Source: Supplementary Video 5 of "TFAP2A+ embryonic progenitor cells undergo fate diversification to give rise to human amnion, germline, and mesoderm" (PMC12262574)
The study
The authors differentiate human pluripotent stem cells in 2D for three days. Single cells are plated at low density on Geltrex in E8 medium, then given medium containing 4% Geltrex (the overlay), with no added BMP4. They ask how early embryonic cell types arise, including primordial germ cell-like cells, amnion-like cells and mesoderm-like cells.

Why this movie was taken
To follow TFAP2A reporter expression live. The cells are UCLA2 human embryonic stem cells carrying TFAP2A-P2A-TdTomato; orange-red signal reports TFAP2A expression. Cells without reporter signal are not visible in this channel. Single panel, spinning disk confocal, 10x objective, merged z-stack, one frame every 20 min. The clock (h:min:s) runs from 21:00 to 67:20, about hours after overlay. No scale bar is visible. Afterwards, positions were fixed and stained for a fate marker, probably SOX17 (germ cell-like cells) here; the stain is not in the movie.

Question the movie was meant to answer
Which cells show TFAP2A reporter signal, when, and how do the signal and the cells change over time?

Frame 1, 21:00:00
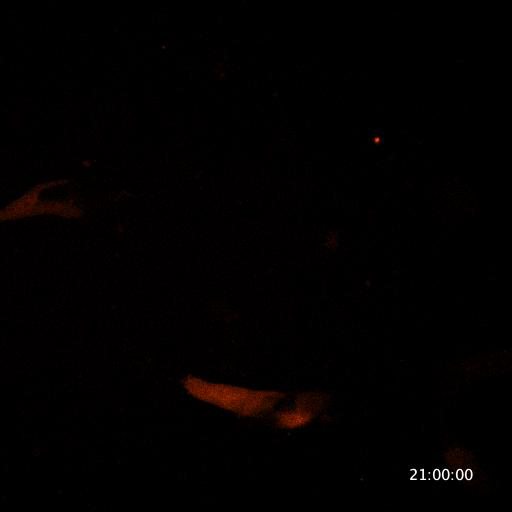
Human pluripotent stem cells in this dish are leaving pluripotency under a dilute Geltrex overlay, with no BMP4 added, so any signal that pushes them toward a new fate must come from the cells, the matrix or the basal medium. In other human stem-cell models TFAP2A is an early to intermediate target of BMP signalling (PMC11272160), and TFAP2A-positive progenitors can become amnion-like or germ cell-like cells (PMC10326346, PMC10203729). Here TdTomato is translated from the same transcript as TFAP2A and separated by P2A. It should fill the cell and, needing time to mature and being long-lived, report onset late and persist after the gene is switched off. The movie tests which cells turn TFAP2A on, and whether they keep it.

At about 21 h, only a few cells have accumulated detectable reporter. A curved, elongated group is strongest, another at one side is weaker, and a few barely visible patches may be cells just starting. Activation is therefore already patchy and uneven in level. The paired bright-field recording of this field shows that the strongest group is itself a small isolated colony, and that other small colonies carry little or no reporter. The dark gap within the strongest group coincides with a rounded inclusion there, so a vacuole or engulfed debris is likelier than a TFAP2A-negative cell.

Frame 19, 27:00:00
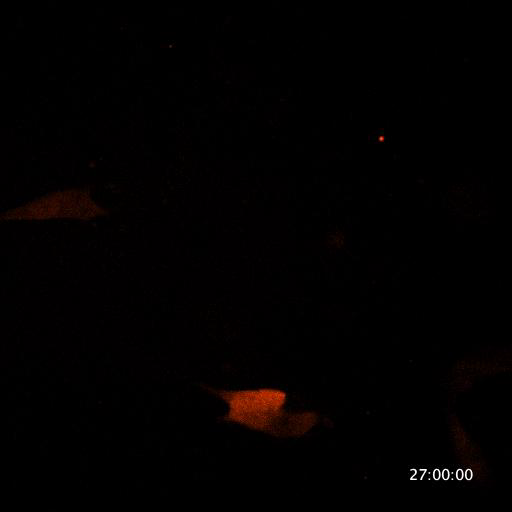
A cell in the strongest TFAP2A reporter-positive group divides at the very start, so having the reporter has not stopped its cell cycle. Its long arm rounds into a sphere by 21:20 and is two bodies split by a clear gap at 21:40, with similar signal, as expected when TdTomato is partitioned between sisters. The daughters are then drawn back in, and the whole group contracts into a ball from about 22:20 to 24:40 around dark inclusions before spreading again into an angular shape with a thin process. A ball of several cells that lasts this long suggests actomyosin contraction in a small cohesive colony rather than mitotic rounding.

By 27 h a brighter part sits against a dimmer one with a fairly sharp border, which favours cells with unequal TFAP2A histories, although thickness could also contribute. The signal stays strong after re-spreading, so it is not merely a product of rounding.

The weaker cell spreads without clearly brightening. Faint reporter now outlines a curved band at the opposite side, probably thin cells beginning expression. The dark area it curves around is bare matrix in the paired bright-field recording, not TFAP2A-negative cells. Recruitment of new TFAP2A-positive cells remains slow.

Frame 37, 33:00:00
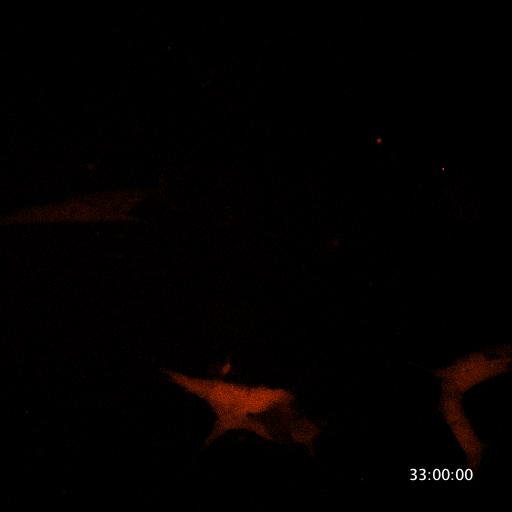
The curved band of cells is the main new TFAP2A-expressing group: its mean reporter roughly doubles between 27:40 and 33 h, while it narrows into sharply edged, elongated arms. Rising signal along the whole band suggests that its cells share an activating cue, perhaps endogenous BMP or their exposed position, but the movie cannot separate these. Thickening could add to the brightness, though the band stays bright after its tip re-extends.

That tip is a dividing cell. It rounds at 29:40 to 30:00, is two lobes split by a cleft at 30:20 and has spread again by about 31:20. A cell in the strongest group divides almost at the same time: a body of intermediate reporter rounds at 29:40 and two bodies with a dark border lie in its place at 30:00. Cells accumulating TFAP2A reporter are therefore proliferating in both groups.

The strongest group resolves into at least four bodies of unequal reporter level. One cell sends out a long, tapering process, and the group becomes branched, as expected of motile, adherent cells. The weaker, distant cell spreads by about 40% and dims while its summed signal hardly changes, so it is thinning, with no sign of renewed TFAP2A accumulation.

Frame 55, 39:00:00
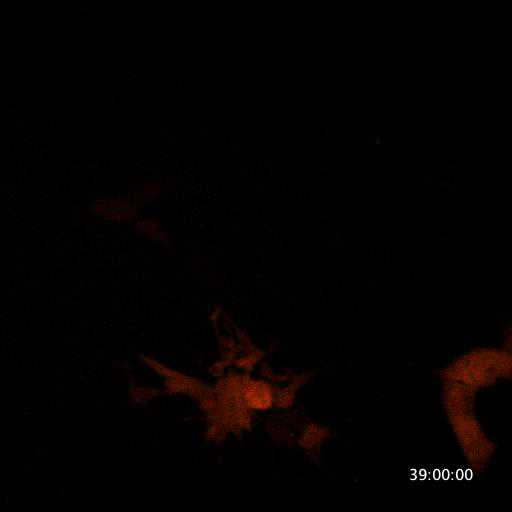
The strongest TFAP2A-positive group becomes much more protrusive without spreading its reporter to obvious new cells. From about 35 to 36 h, a small spur on one side grows into a branched, lacy extension with dark gaps, while tapering arms lengthen on both flanks. Actin-driven protrusions are probably threading through the matrix or around TFAP2A-negative neighbours, though the gaps could also be vacuoles. A cleft separates two bodies at 35 h and is lost by 36 h, so these cells move against and over each other. The bright, round body prominent at 38 to 39 h may be a rounding cell or one stacked on another, so its brightness need not mean more TFAP2A.

The curved band broadens and still gains reporter: its mean rises by about a third while its area also grows, which fits continued TFAP2A synthesis rather than mere thickening.

The distant cell is drawn in against the edge of a colony that is otherwise almost reporter-negative, as the paired bright-field recording shows, and is two faint patches by 39 h. Its summed signal falls by about half, more than thinning explains. A stationary bright particle nearby also fades over these hours, so lost focus probably contributes, alongside any fall in TFAP2A expression.

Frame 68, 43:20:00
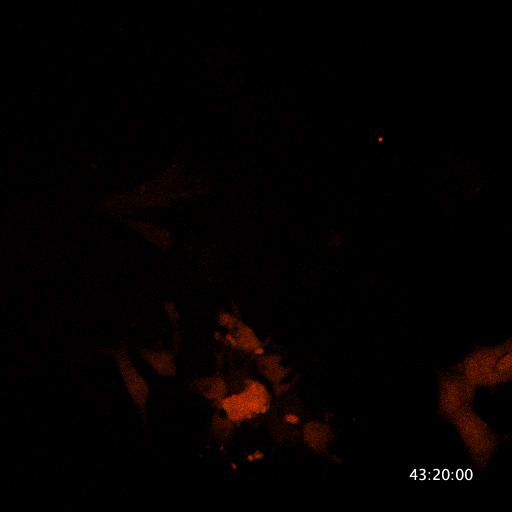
The strongest TFAP2A-positive group is coming apart into individual cells. From about 41 h one arm separates into bodies that become spindle-shaped, and the lacy extension condenses into discrete cells. Part of what I called protrusions was therefore whole cells linked together. Loosened cell-cell adhesion and greater motility could explain this, perhaps an EMT-like change, but no adhesion marker is shown.

The brightest cell elongates, then contracts into a ragged, compact body. Its signal stays high through these shapes, so it probably holds more reporter than its neighbours, though thickness may add. Small bright fragments appear beside the group by 41:40 and persist, suggesting a dying cell or cytoplasm torn off during retraction; the source is not resolved.

In the curved band, another cell divides: it gathers into a compact body at 39:20, is two-lobed at 39:40 and two bodies with a deep cleft at 40:00, and re-spreads by 40:20. A thin dark border still crosses that part at 42 h, as expected between sisters. Reporter-positive cells there keep cycling. The distant pair spreads but remains faint.

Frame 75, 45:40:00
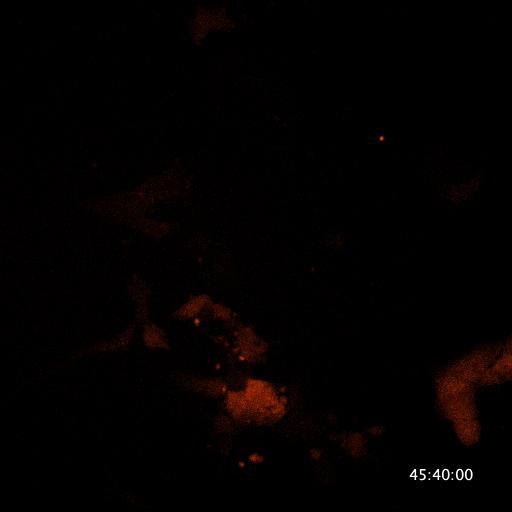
TFAP2A reporter-positive cells divide in both groups within two hours. A dispersed spindle cell rounds up at 43:40, is two bodies by 44:00 and re-spreads as two spindles by 44:20; its neighbour rounds at 45:00 and is a pair by 45:20. In the curved band, the tip cell is a smooth sphere at 44:40, two bodies split by a dark gap at 45:00, and has flattened back into the band by 45:40. Sister cells start at similar reporter levels, as expected if TdTomato is partitioned between them. Division therefore shares out existing reporter, and levels hold only if synthesis keeps pace. One daughter of the first spindle is no longer visible by 45:00, perhaps thinned or moved away.

The brightest cell sheds or buds small round bodies along one edge while staying intact and bright. That suggests blebbing under stress, perhaps early death, although fragments could also come from neighbours. A cell on its other flank meets a bright fragment at 44:00 and parts from it by 45:20. It dims as it moves off, but its body stays whole, so brief contact with debris is likelier than death.

A faint cell appears at the field's edge, probably having migrated in.

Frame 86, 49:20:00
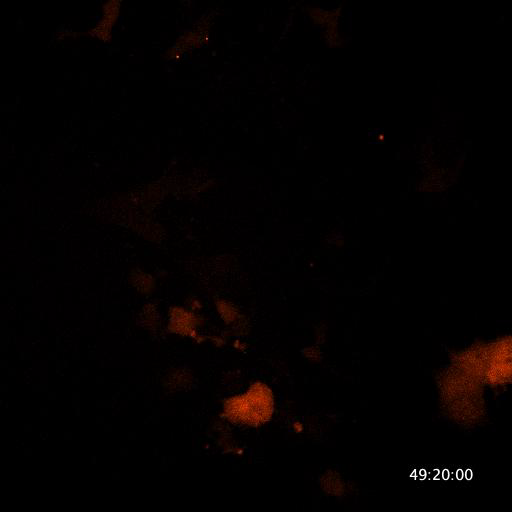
The TFAP2A reporter-positive group keeps scattering and dividing, while the brightest cell recovers. Its edge is covered in small buds until about 47 h; it then elongates and by 49:20 is smooth, compact and still bright. That weakens my suggestion of early death and favours reversible blebbing or nearby debris, although fragments persist around it.

A cell on the group's upper flank is a smooth sphere at 46:40 and two bodies at 47 h, one of which gives the spindle that travels away. A third, dimmer body was already there, so it is not a daughter. The cell beside them is spherical at 48:20 and a two-lobed pair at 48:40, fitting cytokinesis, but the daughters press back together by 49 h. In the curved band, a cell rounds at 46:20 and is two bodies at 46:40.

The earlier sister spindles fade to dim patches, so synthesis probably lags behind dilution there, though spreading contributes. In contrast, the curved band widens, and its part nearest the field's edge brightens within the last two hours behind a sharp border. New synthesis, thickening, or a bright cell moving into view could each add to that. Motile cells with moderate signal appear at the opposite border, probably immigrants rather than new activation.

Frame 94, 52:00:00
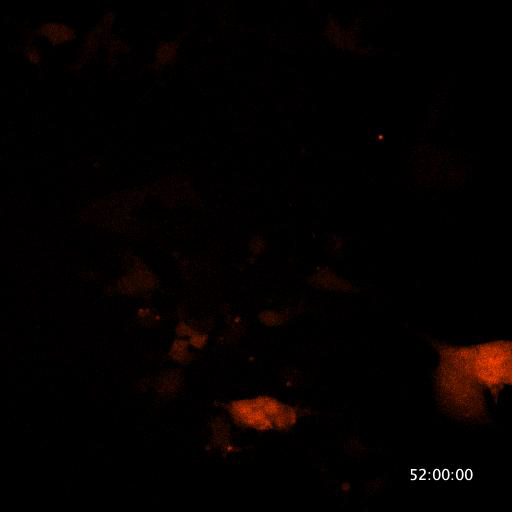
The curved band and the scattered group now diverge in TFAP2A reporter level. The band's part nearest the field's edge becomes the strongest in view by about 49:40 and gains roughly another quarter by 51:40, while the group's brightest body stays steady. Changed illumination would raise both, so continued TFAP2A synthesis in the band is likely, with thickening or movement into view as possible contributors. A sharp border against its dimmer part favours adjoining cells with unequal expression. The band also extends a thin process from its corner by 51 h.

The group's brightest body remodels without losing signal. It stays compact until about 51 h, puts out short processes by 51:20 to 51:40, then elongates. Dark clefts now divide it into lobes, so what I called one cell may be two or more closely packed cells.

The dispersed cells remain motile but dim. One on the group's flank travels away mostly before 50:20, then slows and spreads into a wedge. Dim cells on the opposite side reach the recently divided pair at 50:40 to 51 h, then withdraw, leaving bright fragments where they had been. That pair becomes three-lobed around a dark gap; overlapping sisters and a neighbour could explain this, as could vacuolation.

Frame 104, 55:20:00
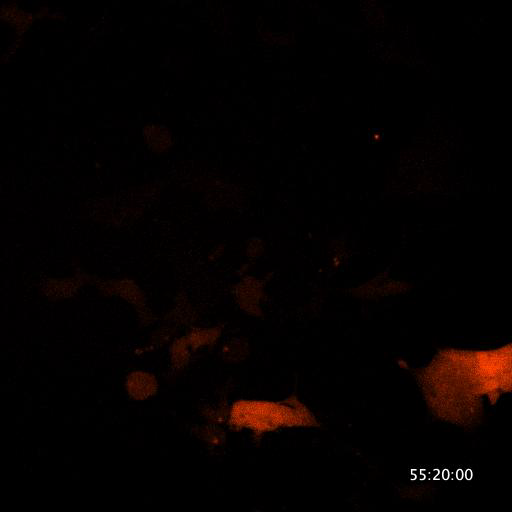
TFAP2A reporter-positive cells keep dividing at both ends of the reporter range. In the group's brightest body, which has stretched into a spindle by 53:40, one end rounds into a smooth sphere at 54:00 and is two bright lobes split by a deep cleft at 54:20, most simply a division, before the cells close into a compact block with new processes. Between 52:40 and 55:20 this cluster's area and summed signal both grow by about a third without loss of mean level, so new TdTomato is probably being made there, although merged z-planes make the sum approximate.

The three-lobed body opens into two spindle-like bodies by 54:20, then rejoins as a curved form. That makes breakup less likely than I suggested and favours at least two touching cells.

A dim, spread cell nearby is a smooth sphere at 55:20, probably entering mitosis; its brighter look probably reflects thickness, not renewed expression. Another, beside the bright cluster, rounds at 54:40 and is two touching bodies at 55:00, fitting division; its bright inclusions probably are engulfed debris.

The curved band advances toward the group behind a thin process, and its reporter still rises. The wedge-shaped cell resumes travelling away.

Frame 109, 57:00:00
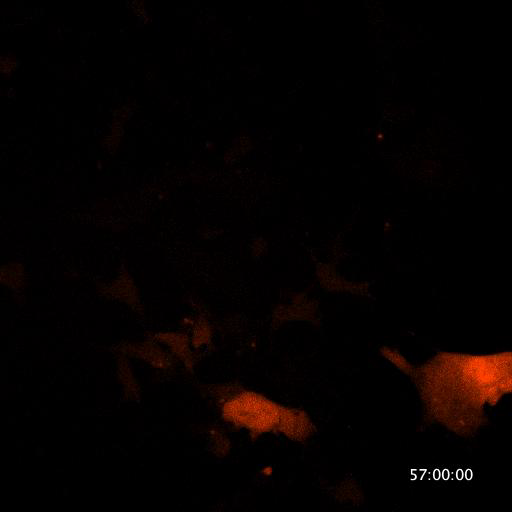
A dim TFAP2A reporter-positive cell completes mitosis, again showing that low-reporter cells still cycle. The sphere seen at 55:20 is two-lobed at 55:40, and its products flatten by 56:00 into weak, irregular cells that look like two spindles by 56:20. Their signal falls within 40 min, too fast for TdTomato turnover, so the sphere's brightness was mainly thickness, as suspected. They then mingle with the neighbouring pair, which parts along a cleft and moves up against them.

The group's brightest body resolves into a large, high-reporter part and a smaller, dimmer cell that withdraws its tapering tip by 56:40. The border between them persists, supporting adjoining cells with unequal TFAP2A histories. The two weak patches beside them survive, as expected of living daughters.

The wedge-shaped cell reverses: it throws out a long, thin process at 56:00, then draws its body back toward the group. Its travel is therefore exploratory rather than steady escape. The curved band lengthens its process toward the group, with its reporter level little changed and now well above that of the group's brightest body.

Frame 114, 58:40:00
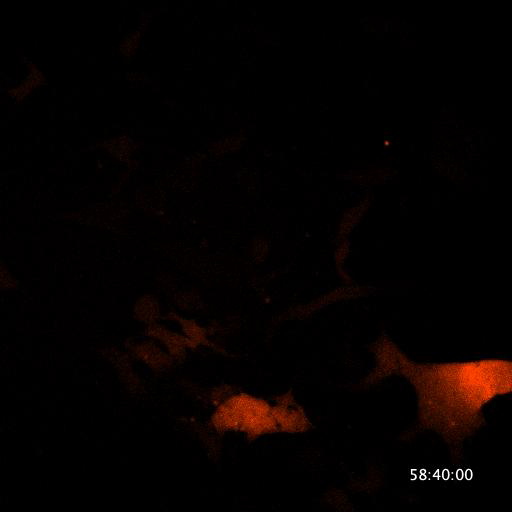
Contact between dim TFAP2A reporter-positive cells is brief, and they stay highly motile. Two cells between the group and the curved band converge into a star-shaped patch by 57:40, stay joined or overlapping for about 40 min, then become two long, thin spindles at a steep angle by 58:40. Such touch-and-part behaviour resembles contact repulsion in mesenchymal cells, though they may simply have crossed. Their fainter look is probably due to thinning.

The curved band turns its narrow process into a broad, forked protrusion from 58:00, with a branch reaching toward the group. This suggests a lamella spreading from an anchored arm, and its reporter level holds.

In the central bright pair, the smaller cell re-extends its tip at 57:40, pulls it back, then develops dark holes and a spike by 58:20. Vacuoles, or gaps between folded protrusions, could explain these; reporter is retained, so lysis is unlikely. The wedge-shaped cell is probably the one now round beside the dispersed cells, perhaps entering mitosis, but no division is visible yet.

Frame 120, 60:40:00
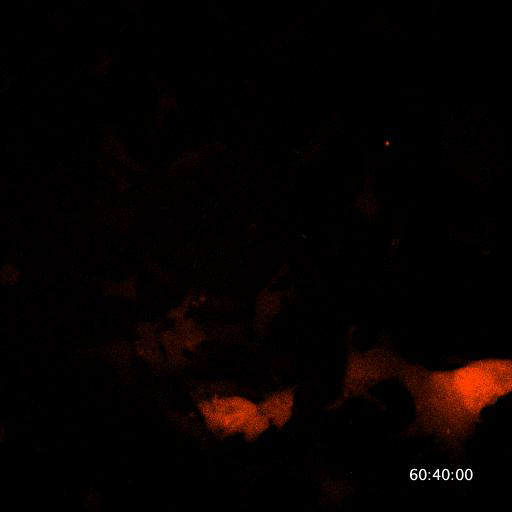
The curved band's TFAP2A reporter-positive cells are exploring the space toward the group rather than advancing steadily. Their forked protrusion fuses into a broad, tapered arm by 59:40. A new spur sprouts from it at 60:00, lengthens to a club-tipped process by 60:20 and is already thin and hooked by 60:40, while the lower branch curls around a dark space. That space could be empty matrix or hold TFAP2A-negative cells. The band's bright part stays bright as its dimmer front remodels, consistent with unequal reporter levels in adjoining cells.

In the central bright pair, the smaller cell's dark holes largely close as its spike lengthens and then withdraws by 60:20, favouring gaps between protrusions over lasting vacuoles. The pair keeps its reporter, and a notch deepens between its two cells.

The two spindles meet end to end at 59:00 and part by 59:40, supporting brief contact. The round cell I thought might divide appears to flatten by 59:20, with no daughters resolved, so mitosis is now less likely.

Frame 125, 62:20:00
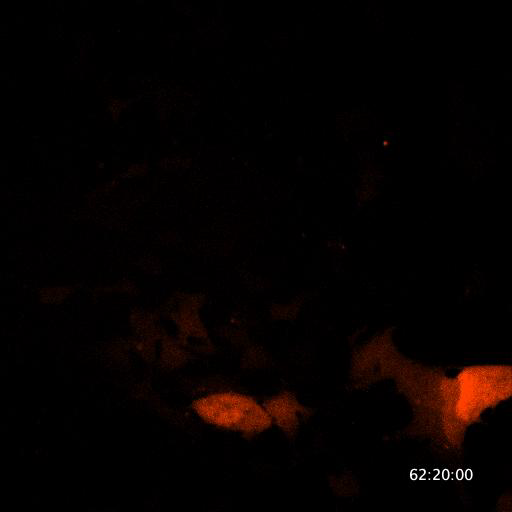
Another dim TFAP2A reporter-positive cell is seen dividing, so proliferation continues past 60 h. One of the two spindles between the group and the curved band rounds by 61:00, is two separate spheres by 61:20 and has flattened into two faint cells by 61:40. The daughters start with similar signal, again showing existing TdTomato being shared out.

The curved band now resolves into separate cells. A rounded lobe of intermediate reporter bulges between its bright and dim parts from 61:20, and a gap opens beside it at 61:40, then narrows as the bright cell presses back. The sharp border that remains strengthens the case for unequal TFAP2A histories over a thickness gradient. The lobe could be a third cell or a bright protrusion overlapping a dim neighbour. At the front, the hooked spur and lower branch withdraw by 61:20, so that probing was not sustained.

In the central bright pair, the larger cell becomes a smooth ellipsoid and a cleft isolates its dimmer, spiky neighbour; both remain clearly reporter-positive. The band's brightest region now reaches the top of the recorded range, so any further gain there would not show.

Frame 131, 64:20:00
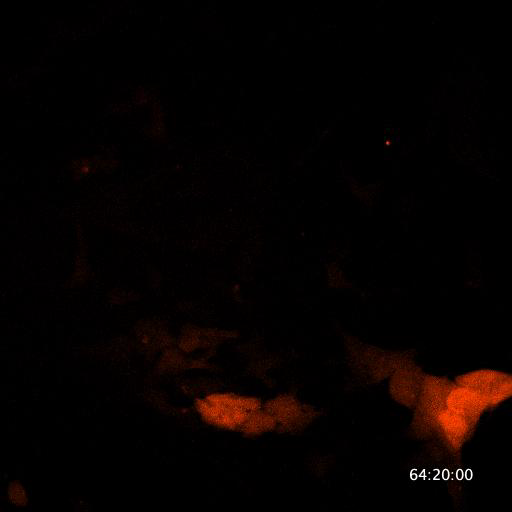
A high-reporter cell in the curved band divides, so strongly TFAP2A reporter-positive cells are still cycling at 64 h, as they were earlier. It gathers into an ellipsoid at 63:40, beside a reopened gap separating it from its equally bright neighbour, becomes two spheres by 64:00, and its daughters flatten against each other by 64:20. They start at similar high signal, as expected from shared TdTomato; whether synthesis then maintains it is not yet known. The band's bright part, including the strip I read as a border, therefore held at least two cells, and rounding or overlap probably exaggerated the step in signal.

The band's dim front also resolves into cells: a smooth, rounded body stands apart by 64:20, perhaps approaching mitosis. A dim cell away from the groups is round at 63:00, paired at 63:20 and faint by 63:40, fitting another division.

The cleft in the central bright pair closes by 62:40, so that separation was transient; several lobes at 64:20 suggest at least three tightly packed cells. A moderately labelled cell at the field's edge probably migrated in.

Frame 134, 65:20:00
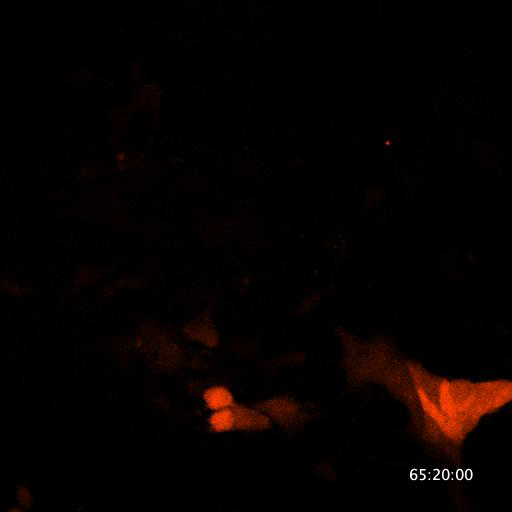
A high-reporter cell in the central cluster, followed through hours of remodelling, divides, so this lineage is neither arrested nor dying. It is still broad and irregular at 64:40, a smooth sphere at 65:00 and two separate, rounded daughters by 65:20, with similarly high signal. This second clear division in the cluster finally discounts my early suggestion that it was dying. Rounding adds brightness, but the mother already outshone its immediate neighbours while spread, so the daughters probably inherit a larger reporter pool. Two dimmer cells remain beside them with a dark border between, confirming at least three cells before this division.

In the curved band, the bright cells, including the recent daughters, re-spread within an hour into tapered wedges, and a thin, bright strip reaches along the dimmer front by 65:20. Their signal stays high, though an hour is too short to show renewed synthesis. The rounded body I thought was nearing mitosis shrinks from view at 64:40 and merges into the spreading front by 65:00 without visible daughters, so shape change or overlap is likelier.

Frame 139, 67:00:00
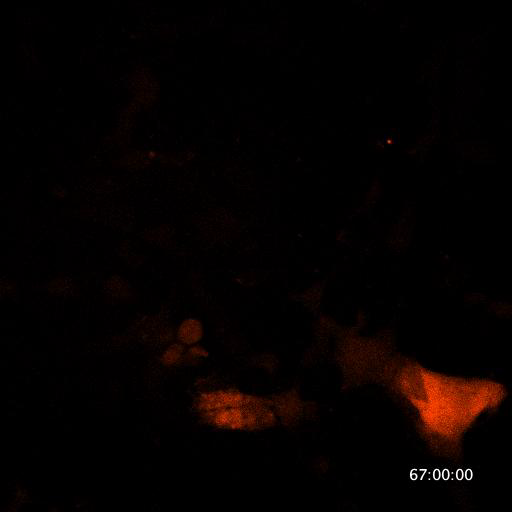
The daughters from the central cluster's latest division stay together rather than scatter. They flatten against each other by 65:40, and by 67:00 they and their neighbours form a low, compact cluster crossed by thin dark borders. These cells probably remain adherent, in contrast to the roaming dim cells. Their signal first falls as rounding ends, which is mainly thickness. The cluster's summed signal then keeps falling, by about a third between 64:40 and 67:00, without its area growing, so flattening alone does not explain it. Reporter loss or a drift out of the imaged planes could; the cells still outshine the dim ones.

In the curved band, the bright cells close together until their borders blur, leaving a dim wedge that is probably a low-reporter cell squeezed between or overlapped by them. Their outer end withdraws from the field's edge from 66:40. Reporter remains high three hours after the 64:00 division, though stable TdTomato could explain that without continued synthesis.

Above the cluster, an angular, dimmer cell becomes a smooth sphere at 66:40 and is still round at 67:00. Mitotic entry is likely, but it has not divided; the two small bodies beneath it were already emerging before it rounded, so they are not its daughters.

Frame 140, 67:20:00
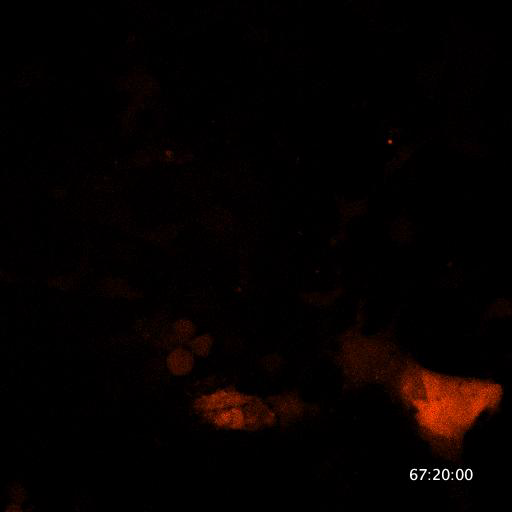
The small trio of TFAP2A reporter-positive cells above the compact cluster has rearranged, probably through division of the upper sphere seen at 67:00. Two smaller bodies of similar signal now sit at and beside its position, while a larger sphere lies below. If the upper two are sisters, the two earlier lower bodies may have been lobes of one cell that has now rounded, perhaps entering mitosis itself. The count stays at three, though, so the original sphere could simply have slid past its neighbours.

In the compact cluster, cells stay in contact as their internal borders sharpen and shift. The curved band keeps its high reporter around the shrinking dim wedge, and its low-reporter front loses its thin link to a faint patch beyond.

The movie thus ends with a few cohesive, high-reporter cells among scattered dim ones. Unequal TFAP2A synthesis and dilution by division could both contribute, but reporter level alone does not reveal their fates; the fixed stain must.

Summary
Human pluripotent stem cells switch on TFAP2A unevenly as they leave pluripotency under the Geltrex overlay. In other human models BMP induces TFAP2A early (PMC11272160) and a matrix overlay raises it when BMP4 is given (PMC10326346); the cue here is not shown. TdTomato level reflects synthesis, dilution by growth and division, and slow loss. At 21 h one small colony was already positive and a weaker patch lay apart from it. A curved band of cells rose from barely detectable to clear by 33 h and outshone every other cell by about 50 h. The first group became branched by 39 h and scattered from about 41 h into motile cells, which mostly dimmed, while its brightest cells stayed together and their summed signal nearly doubled between 47 and 63 h. Cells divided throughout, dim (44:00, 55:40, 61:20) and bright (21:40, 54:20, 64:00, 65:20), and the band also at 30:20, 40:00, 45:00 and 46:40; sisters shared similar reporter. By 67:20 two compact, high-reporter groups remained among scattered dim cells.

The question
The movie answers this partly. Signal appears at different times: the first group before 21:00, the band between 21:00 and 33:00. Levels then diverge: the band and central cluster gain reporter, while scattered cells and the early distant patch fade. Positive cells migrate, change shape and divide throughout. The paired bright-field recording of the same field shows other colonies that grow large while staying nearly dark, so strong activation is confined to a few clusters. The movie does not give the first group's onset or show whether dimming means TFAP2A is off, because TdTomato persists and thickness and focus alter brightness: a stationary particle faded and recovered between 30 and 43 h while the distant patch dimmed, and the band reached the top of the range near 62 h. Without the fixed stain, no cell can be assigned to a fate.

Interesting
1. High-reporter cells end cohesive, while dim cells roam. TFAP2A level may track adhesion or fate, but few cells and probably few lineages are seen, so confidence is moderate for the pattern and low for the cause. Track all cells with a nuclear label, stain E-cadherin and N-cadherin with fate markers, and perturb TFAP2A.

2. Division does not by itself dilute reporter: the band divided repeatedly, yet its summed signal rose more than threefold between 46 and 62 h, whereas the 44:00 sister spindles faded within hours. Sustained versus falling synthesis is the simplest reading, with moderate confidence, since cells entering at the field's edge and thickness add error. Lineage tracking with a destabilised reporter or nascent TFAP2A RNA imaging would test this.

3. The central cluster's signal falls by about two fifths over its last three hours without spreading, while the band falls much less. Late loss of TFAP2A expression or drift out of the imaged planes could explain this; confidence is low. Longer imaging with a constitutive second fluorophore would separate them.

